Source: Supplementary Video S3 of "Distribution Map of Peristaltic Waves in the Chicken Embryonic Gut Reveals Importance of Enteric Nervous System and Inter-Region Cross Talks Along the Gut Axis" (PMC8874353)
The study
The authors dissect the gut from chicken embryos, film its spontaneous movements in a dish, and map where peristaltic waves (travelling local contractions) start along the gut axis. They also test the role of the enteric nervous system.

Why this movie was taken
It compares the same kind of specimen, jejunum at embryonic day 12 (E12), in normal medium (title card "E12 Control") and then in medium with 10 µM tetrodotoxin (TTX), a sodium channel blocker used to stop neural activity. In the experiment, one jejunum was recorded for 10 min, TTX was added, and after 10 min of rest it was recorded again. The two conditions are expected one after the other, not side by side. The images are ordinary stereomicroscope views with no fluorescent marker. White and red arrows were added by the authors to point to sites along the gut. Images were taken at two frames per second; a min:sec clock and "×20" (probably playback speed) are printed. The clock probably restarts for the second condition. No scale is given.

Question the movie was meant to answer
Does blocking neural activity change the jejunum's movements, including where waves start, or not?

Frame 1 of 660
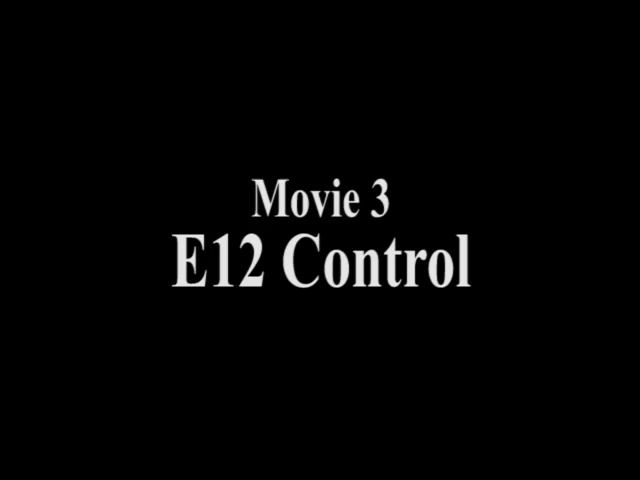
The jejunum of a twelve-day chick embryo is a soft tube that can contract once isolated in a dish, without food or input from the brain. Its epithelium lines the lumen, and mesenchyme and a young circular smooth muscle layer surround it; the longitudinal muscle and the interstitial cells of Cajal, the pacemakers of mature gut, are probably still maturing. Neural crest-derived neurons and glia have already colonised the wall and are building the enteric plexuses. When muscle cells at one site depolarise, calcium enters, myosin pulls and a ring narrows; excitation passing to neighbouring cells, probably largely through gap junctions, carries that ring along the tube as a peristaltic wave.

What selects the starting site is the open question. Tetrodotoxin blocks the voltage-gated sodium channels behind most neuronal action potentials, whereas calcium-driven muscle excitation can largely survive it. Waves that persist from the same sites would point to a muscle or Cajal-cell origin; lost or displaced waves would implicate neurons. Other work on embryonic chick gut suggests that early motility is largely myogenic.

The gut's activity cannot be judged yet: the card "E12 Control" says only that the untreated baseline, with neural signalling intact, comes first.

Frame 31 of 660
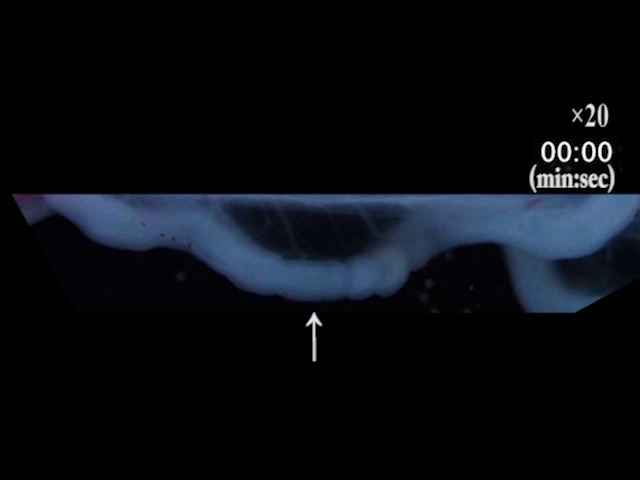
The untreated jejunum lies in a shallow loop, still tethered by its mesentery, the thin sheet in which fine strands, probably vessels and their accompanying tissue, run to the gut wall. With that attachment and no blood flow or brain input, any movement must come from the wall itself, where circular muscle and enteric neurons are both still able to act.

The tube is not uniformly wide. Close-set creases cross it where the loop turns sharply back toward the mesentery, while the middle of the loop, marked by the authors' arrow, is smoother. The creases could be rings of contracted circular muscle, but a bent, tethered tube also buckles; only rings that move or relax would show active contraction. The arrow probably marks a site where waves start, though nothing in this first image (clock 00:00) shows a wave yet. It serves as the resting reference for what follows.

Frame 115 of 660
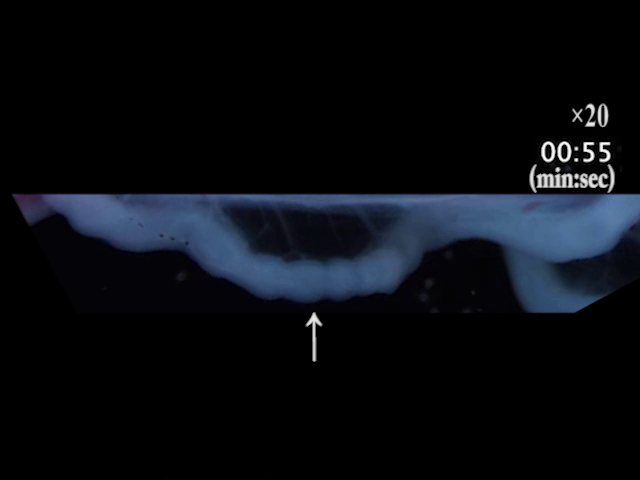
The untreated jejunum is contracting actively, and the marked site is where waves begin. The wall at the arrow narrows near 00:04, again near 00:30 and again near 00:56, and each time paired rings leave it, one along the flank away from the bend and one toward the sharp bend. The creases at the bend are therefore mostly arriving rings, not fixed buckling.

Circular muscle at this site is probably depolarised by calcium entry, and excitation then passes outward from cell to cell while the wall behind relaxes. Each ring takes roughly 15–20 seconds to move one gut width. At about 28 seconds between waves, a new ring starts before the last has gone far, so rings sit only one to two gut widths apart and the loop looks beaded.

A second train of rings enters from the other end of the visible gut and runs toward the specked segment at the foot of the loop. It fades there, facing the rings that come down from the arrow. Opposing waves in embryonic chick gut are known to annihilate when they meet (PMC5319669), as tissue just excited is refractory. With neurons unblocked, this baseline cannot separate muscle from neural drive.

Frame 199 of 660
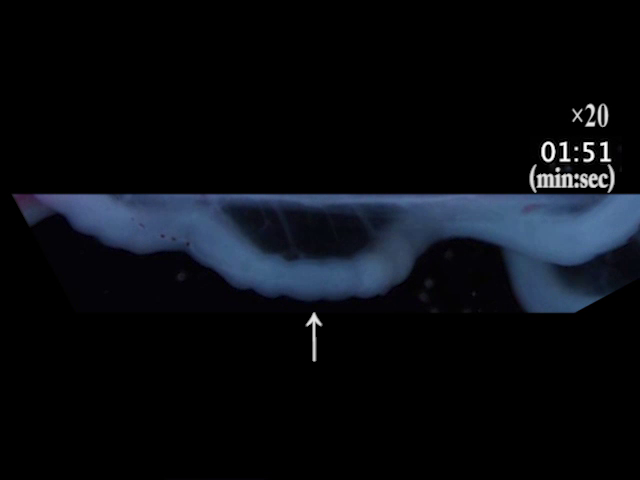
The untreated jejunum keeps launching waves from the marked site, where circular muscle is excited about every 28 seconds and recovers fully in between. The wall at the arrow is narrow at the start of this interval, wide by 01:14, narrow again near 01:30, wide by 01:42 and starting to narrow again by 01:51. The broad bulges and shallow scallops on the flanks are the spaces between rings already travelling away from the mark on both sides.

The gut beyond the sharp bend is active too. Successive shallow rings cross it toward the marked loop, so a given point is notched, smooth and notched again as each passes. A similar train still runs from the other end toward the specked segment and fades there. The marked loop therefore sends waves out on both sides while its neighbours send waves toward it, so more than one origin must be working along this jejunum.

Each relaxation probably reflects calcium being cleared from the muscle, which lets the wall spring back. Since no food needs moving, the contractions may serve growth: in embryonic chick gut, circular contraction stretches the tube lengthwise and promotes elongation (PMC8206791).

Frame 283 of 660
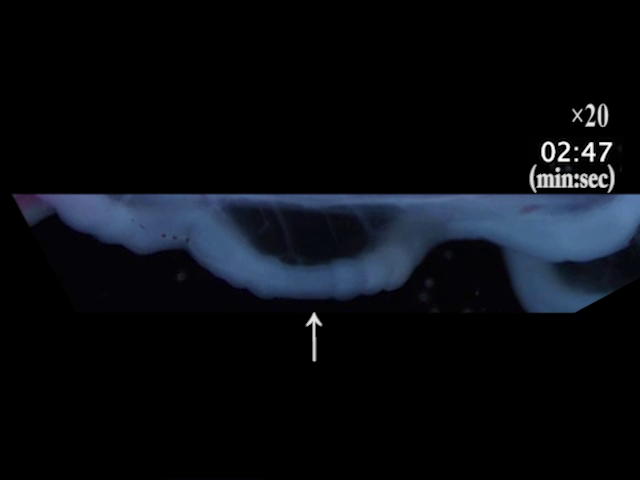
The marked stretch of jejunum goes through two more full cycles, then begins to stay contracted. The wall is narrowed by about a quarter near 02:00, refills by 02:10, narrows again by 02:29, and this time barely recovers: at 02:38 it is still narrow, and by 02:47 a longer, smooth-edged stretch is drawn in. That smoothness does not mean rest. Circular muscle is shortening over a wider zone, probably because one contraction now follows before the last has relaxed.

Rings still leave this zone on both flanks, so a wave merely passing through would not explain it; the mark behaves as a starting site. The bulges may be partly passive, because luminal fluid squeezed from a contracted ring would distend relaxed wall beside it. Creased, wider gut persists toward the sharp bend, where rings crowd together.

The interval between waves remains near 26–29 seconds. Neurons remain unblocked, so this recurrence, its place and its pace are the behaviour to look for under tetrodotoxin.

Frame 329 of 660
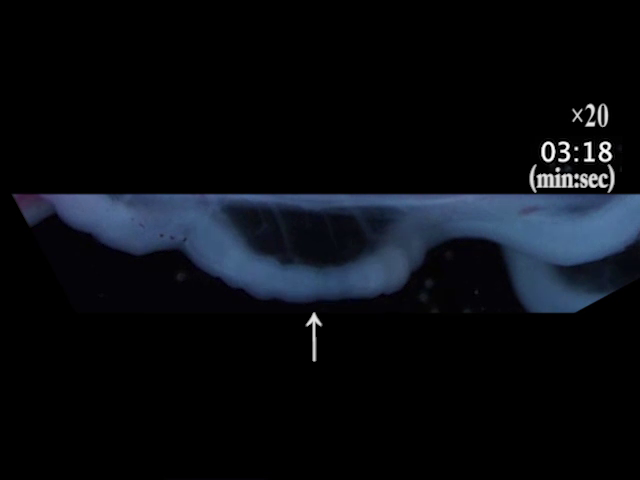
Circular muscle around the marked site now holds a sustained narrowing, still with neurons unblocked. After a shorter contraction near 02:53, the wall at the arrow stays at its narrowest from 03:01 to 03:18 without refilling as it did earlier, and the narrow zone widens to include the stretch toward the bend. Tone has probably risen there because contractions overlap before calcium is cleared. Shallow rings still peel off along the flank away from the bend, so the site goes on sending out excitation even while it remains short of full relaxation.

The neighbouring segments send waves the other way. Beyond the sharp bend, a shallow notch on the outer edge shifts toward the marked loop from 02:57 to 03:08. At the opposite end, a clearer notch creeps steadily toward the specked segment from about 02:58 to 03:18. Excitation probably passes from muscle cell to muscle cell in both, each cell recovering behind the ring. Several origins therefore operate along this jejunum, and the specked segment is where two wave trains meet, not where they start.

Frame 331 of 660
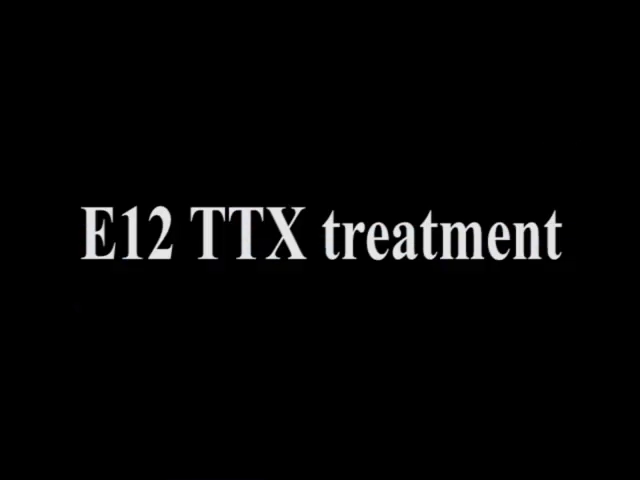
No gut is in view: the card "E12 TTX treatment" marks the switch to the drug, so the jejunum's response cannot be judged yet. According to the methods, the tissue spends ten minutes in tetrodotoxin before filming resumes, so any immediate reaction goes unseen. By then, most enteric neurons should be unable to fire sodium-driven action potentials, because 10 µM is far above the nanomolar doses that block sensitive channels elsewhere. Muscle calcium channels and gap junctions should be largely spared.

The baseline to compare is repeated narrowing and refilling at the marked site, with activity in the neighbouring segment too. If both persist, neuronal firing is not required for them, although tetrodotoxin-resistant channels or spike-independent transmitter release could remain. A loss would point toward neurons less cleanly, since this dose can also partly block the sodium channel Nav1.5, found in some mature gut muscle and Cajal cells.

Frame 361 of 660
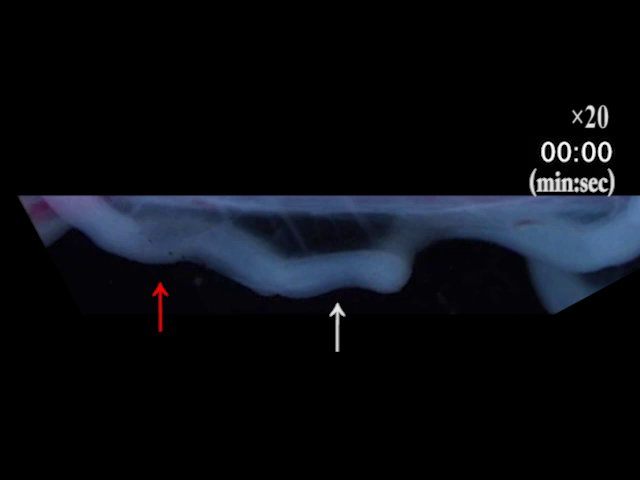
The jejunum has now spent about ten minutes in tetrodotoxin, according to the methods, so sodium-driven firing in its enteric neurons should be largely silenced. Its wall looks smoother than in the baseline: the close-set creases at the sharp bend are missing, and only broad undulations remain, with a shallow dip in the outer edge at the white arrow. The circular muscle could have lost tone or rhythmic drive, but it could equally be between contractions, as the untreated gut also had smooth phases, and even narrowed, smooth-edged stretches. The loop also lies in a more open shape, so less bending may mean less buckling.

The clock restarts at 00:00, and no movement can be judged yet. A second, red arrow now marks gut farther along the tube, near the mesentery. The authors may be pointing to a new starting site, with the white arrow keeping the earlier one. If so, the test is which site narrows first and repeatedly.

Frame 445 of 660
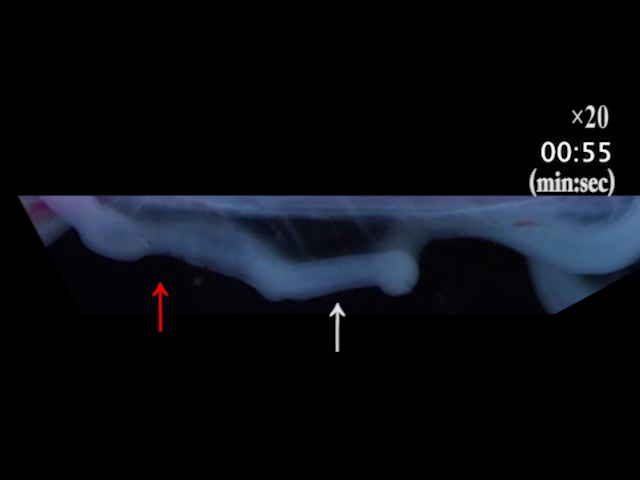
The jejunum keeps contracting in tetrodotoxin, so sodium-driven neuronal firing is not needed for this motility if the block is effective. The smooth wall at 00:00 was only a pause. The white-arrow site narrows at about 00:05 and again near 00:42, and each contraction spreads both ways, reaching the sharp bend, which swells into a bulb, probably with displaced luminal fluid. The site lies just bend-ward of the same mesenteric strand as in the baseline, to within about a third of a gut width, so this origin has been kept.

The red-arrow site is a second origin. A ring appears there near 00:08 with fuller wall on both sides, then splits: one ring runs toward the loop and another runs outward, trapping a bulb of gut against a ring coming from the far end at about 00:22–00:27. The same begins again near 00:53. In the baseline this specked segment only received waves.

Excitable circular muscle is the likeliest source; pacing by Cajal cells is reported to start around day 14 in chick (PMC9465477). The waves are about 36 seconds apart, slower than before, and each spreads faster through the loop, so fewer rings are present at once. Neurons could still tune this, but time and handling also changed.

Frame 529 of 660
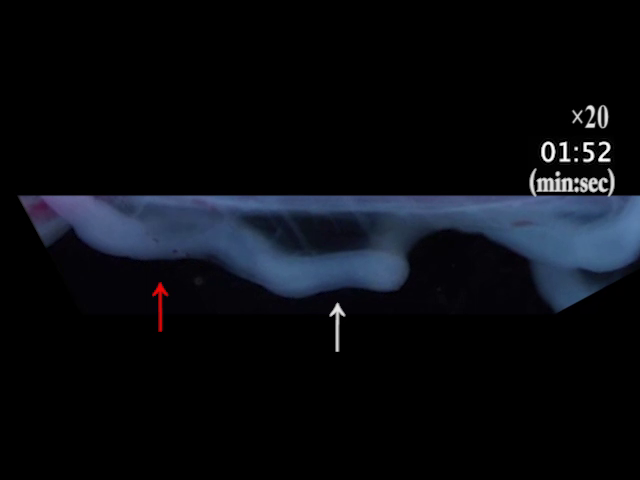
The jejunum's circular muscle repeats the same cycle in tetrodotoxin, so a drive persists without sodium-driven neuronal firing, if the block is complete. After relaxing by 01:14, the wall forms a waist at the white arrow near 01:21. By 01:32 the narrowing reaches the sharp bend, again swelling it into a bulb, while the near flank narrows too; the loop has refilled by about 01:50. This is spread both ways from one site.

The red-arrow site starts its own waves. The ring it began before this interval moves outward, and at about 01:00 it squeezes a bulb of gut against a ring arriving from the far end. A new ring forms under the arrow near 01:35 and again divides, one part traveling outward and the other toward the loop. Waves from the two arrows converge on the flank between them, which narrows by about 01:42 as a dark patch, probably trapped fluid, appears in its lumen. Waves meeting head-on are expected to cancel, because the tissue behind each is refractory.

White-arrow waves come 36 to 40 seconds apart and red-arrow waves about 43, so the two sites do not share one clock. Muscle that depolarises spontaneously and then recovers could set both intervals without a neuronal pacemaker.

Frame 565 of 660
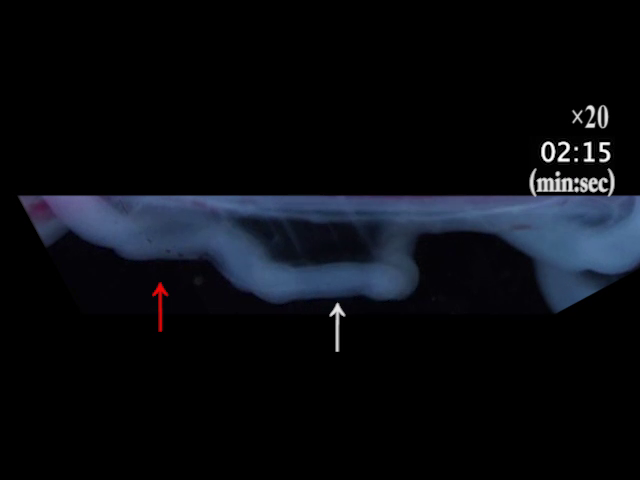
The jejunum goes through another contraction cycle in tetrodotoxin. A waist deepens at the white arrow from 01:57 to 02:03, and narrowing extends toward the sharp bend by 02:07, leaving the bend as a compact bulb. The neck beside the bulb is still tight at 02:13, by which time the near flank has narrowed as well. This sequence supports travelling contraction, with excitation probably passing between coupled muscle cells and each recovering after it contracts.

The interval since the previous white-arrow wave is about 40 seconds, much as before, and views a second or two apart show only one contraction per cycle, so hidden faster firing at this site is unlikely. Spontaneously excitable muscle remains the best explanation, though the cell type cannot be seen.

The red-arrow site itself stays flat. The indentation near it belongs to a different wave: a notch enters from the far end of the visible gut by 01:57 and creeps along the outer edge toward the red arrow, still short of it at 02:15. Several origins are therefore active in the drug, and the wall under the red arrow is about to receive a wave unless it contracts first.

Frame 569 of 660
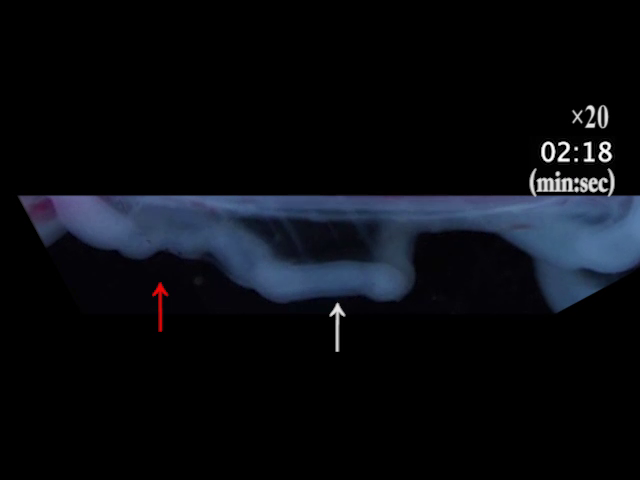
The circular muscle at the red-arrow site contracts as a local ring while nerve firing is presumably still blocked. The outer edge there is nearly flat at 02:15, indents directly under the arrow by 02:17, and deepens in the same place by 02:18. The ring arriving from the far end is still visible as a separate notch, with a bulge of unexcited wall between the two. The new contraction therefore started at the mark before the travelling ring got there, which is strong evidence for local initiation, although only the outer edge is clear.

The muscle at the mark has not been excited twice: the earlier indentation nearby was the approaching ring, so this is its first contraction since about 01:35, some 42 seconds before.

The white-arrow site shows no new waist and is refilling, so the two sites are out of step, the red one now lagging by about 16 seconds. Two patches of spontaneously excitable muscle, each with its own recovery time, would explain this without needing sodium-driven neuronal signals.

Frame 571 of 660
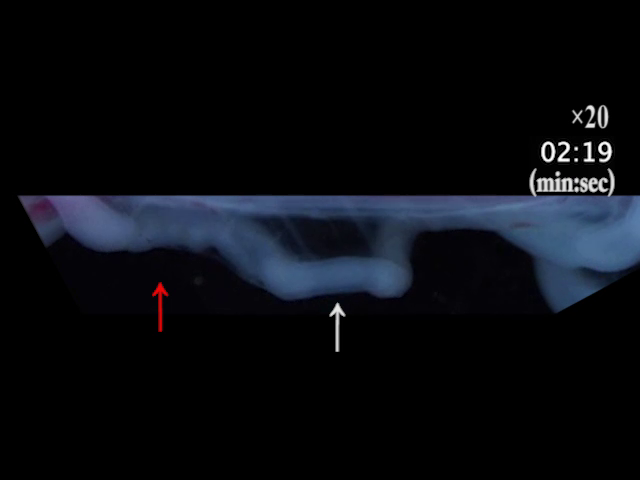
The contraction at the red-arrow site widens within about a second and meets the ring coming from the far end, still in tetrodotoxin. At 02:18 a bulge of wall separated the two; by 02:19 that bulge is being drawn in, and the outer edge from the far notch to the arrow flattens into one longer narrow stretch. This is what a collision should look like: the last relaxed muscle between two fronts is excited from both sides, and neither wave has fresh tissue left to enter. In embryonic chick gut, waves that meet are known to annihilate (PMC5319669).

On the loop side nothing is arriving so close, and there the narrowing extends as the front of the red-arrow wave itself, probably through coupled muscle cells without sodium-driven nerve firing. A surface speck beside the mark barely moves as the edge beneath it retracts, so this is largely real narrowing, not the gut sliding. The white-arrow site forms no new waist and is still relaxing, so the two sites remain out of step.

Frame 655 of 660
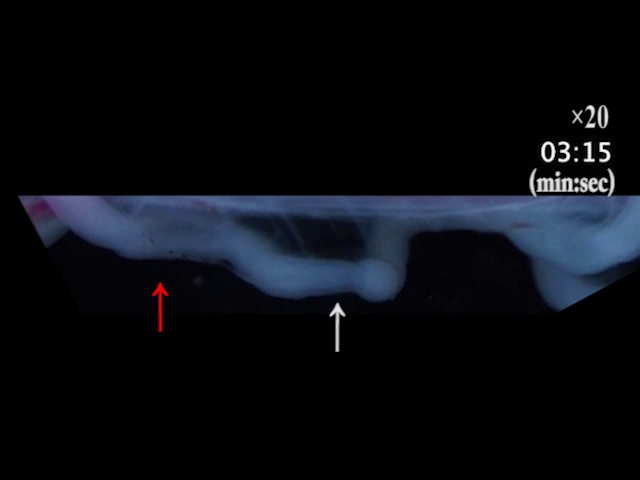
The jejunum completes another contraction cycle in tetrodotoxin and starts a second, both from the white-arrow site. A deep waist stands there at 02:38, and by 02:47 a longer stretch toward the sharp bend is narrowed. The waist re-forms faintly at 02:57, deepens by 03:06, and by 03:15 narrowing reaches the bend, which again swells into a bulb, probably with displaced fluid. This wave follows the last by under 30 seconds, where earlier ones took 34 to 40, so the drive varies from cycle to cycle, as expected if muscle fires by chance once it has recovered.

The red-arrow site is nearly flat until about 02:55, drawn in at 02:57 and relaxed again by 03:15. Once more a ring creeps toward it from the far end and merges with the contraction there shortly after 02:57. The site lags the 02:38 white-arrow waist by about 22 seconds, more than in any earlier cycle. A lag that grows from wave to wave argues against the red site being driven by the white one and for two separate clocks. Persistent waves from the original site argue against sodium-driven neuronal firing being required, though neurons may still tune their pace.

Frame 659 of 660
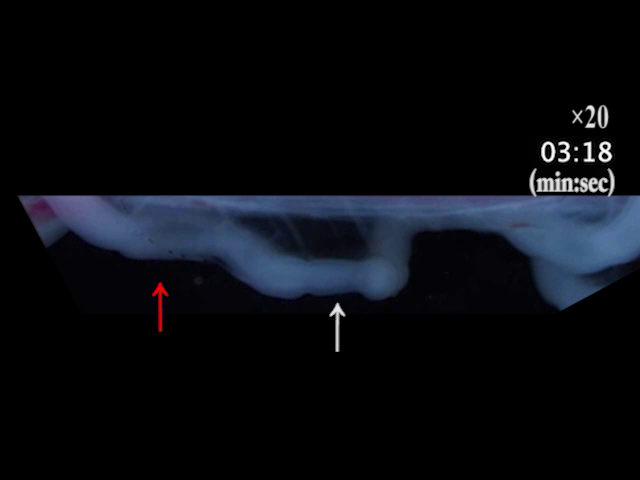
The contraction that began at the white-arrow site is now spreading away from the sharp bend as well as toward it, still in tetrodotoxin. The neck beside the bulb is still tightening. At 03:15 the opposite flank was full, but by 03:17–03:18 a notch cuts into its outer edge just beyond the mark and the wall there begins to narrow, while the bulb at the bend remains distinct. Excitation has probably reached both sides from one starting site, which repeats the pattern of earlier cycles.

The red-arrow site stays nearly flat. It fired about 20 seconds earlier, and its intervals have been 40 seconds or more, so no contraction is due before the movie ends.

Overall, waves persist and still start at the baseline site, so a muscle origin is favoured. A second origin works in the specked segment, which only received waves before the drug. No test here confirms that the neurons were fully silenced, and one gut cannot show whether their loss, or simply time, caused the new origin and the slower pace.

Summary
Circular muscle in the isolated jejunum is excited locally, probably as calcium enters the cells. A ring narrows, excitation spreads both ways to neighbouring muscle, and each region then relaxes.

In the untreated gut (00:00–03:18), the marked site launched a wave about every 28 seconds, and rings left it along both flanks at roughly one gut width per 15–20 seconds. Opposing rings came from the neighbouring segments; those from the far end faded at the specked segment. From about 02:38 the marked site stopped refilling fully.

After tetrodotoxin the clock restarts with a smooth wall, which proved to be a pause. The white-arrow site began waves near 00:05, 00:42, 01:21, 02:01, 02:35 and 03:00. Each swelled the sharp bend into a bulb, probably with displaced fluid. The red-arrow site, in the specked segment, began its own near 00:08, 00:52, 01:35, 02:17 and 02:57. Early ones sent a ring outward; later ones merged with rings arriving from the far end (02:18–02:19).

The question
For this gut the movie answers it: blocking sodium-driven neural activity did not stop the waves or abolish the original starting site. Relative to the same mesenteric strand, the white-arrow origin moved by no more than about a third of a gut width (frames 31–329 against 361–659). Other work found tetrodotoxin without effect on frequency, speed or amplitude at days 7 and 9 (PMC5319669), and Cajal-cell pacing is reported only from about day 14 (PMC9465477), so muscle itself is the likeliest source.

The pattern did change. The specked segment, where rings only faded before, became an origin; waves at the white arrow slowed from about 28 to 34–40 seconds, until a shorter last interval; and narrowing spread several times faster through the loop. Neural silencing could cause this, but so could time: one commentary argues that origins drift continuously both before and after the drug in a purely myogenic gut (PMC9465477). With one gut, no vehicle control, washout or proof of block, the cause stays open.

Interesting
First, the two origins keep separate time. The red site lagged the white by about 3, 10, 14, 16 and 22 seconds, a steady slide that points to independent clocks. Confidence is moderate, from five cycles. Cutting the gut between the sites should leave both intervals unchanged if this is right.

Second, the new origin appeared where two wave trains used to end. Slower waves from the white arrow may leave that muscle unexcited long enough to fire by itself. This is a guess. Pacing the white-arrow site at 28 seconds in tetrodotoxin should silence the red site if it is correct.

Third, rings looked less crowded in tetrodotoxin because waves started less often and spread faster, so one cleared the loop before the next. The change is clear; its cause is not. Neurons might slow conduction, or lower tone and a different loop shape might speed it. Repeated vehicle, lower-dose and washout recordings, plus guts lacking enteric neurons, would separate these possibilities.

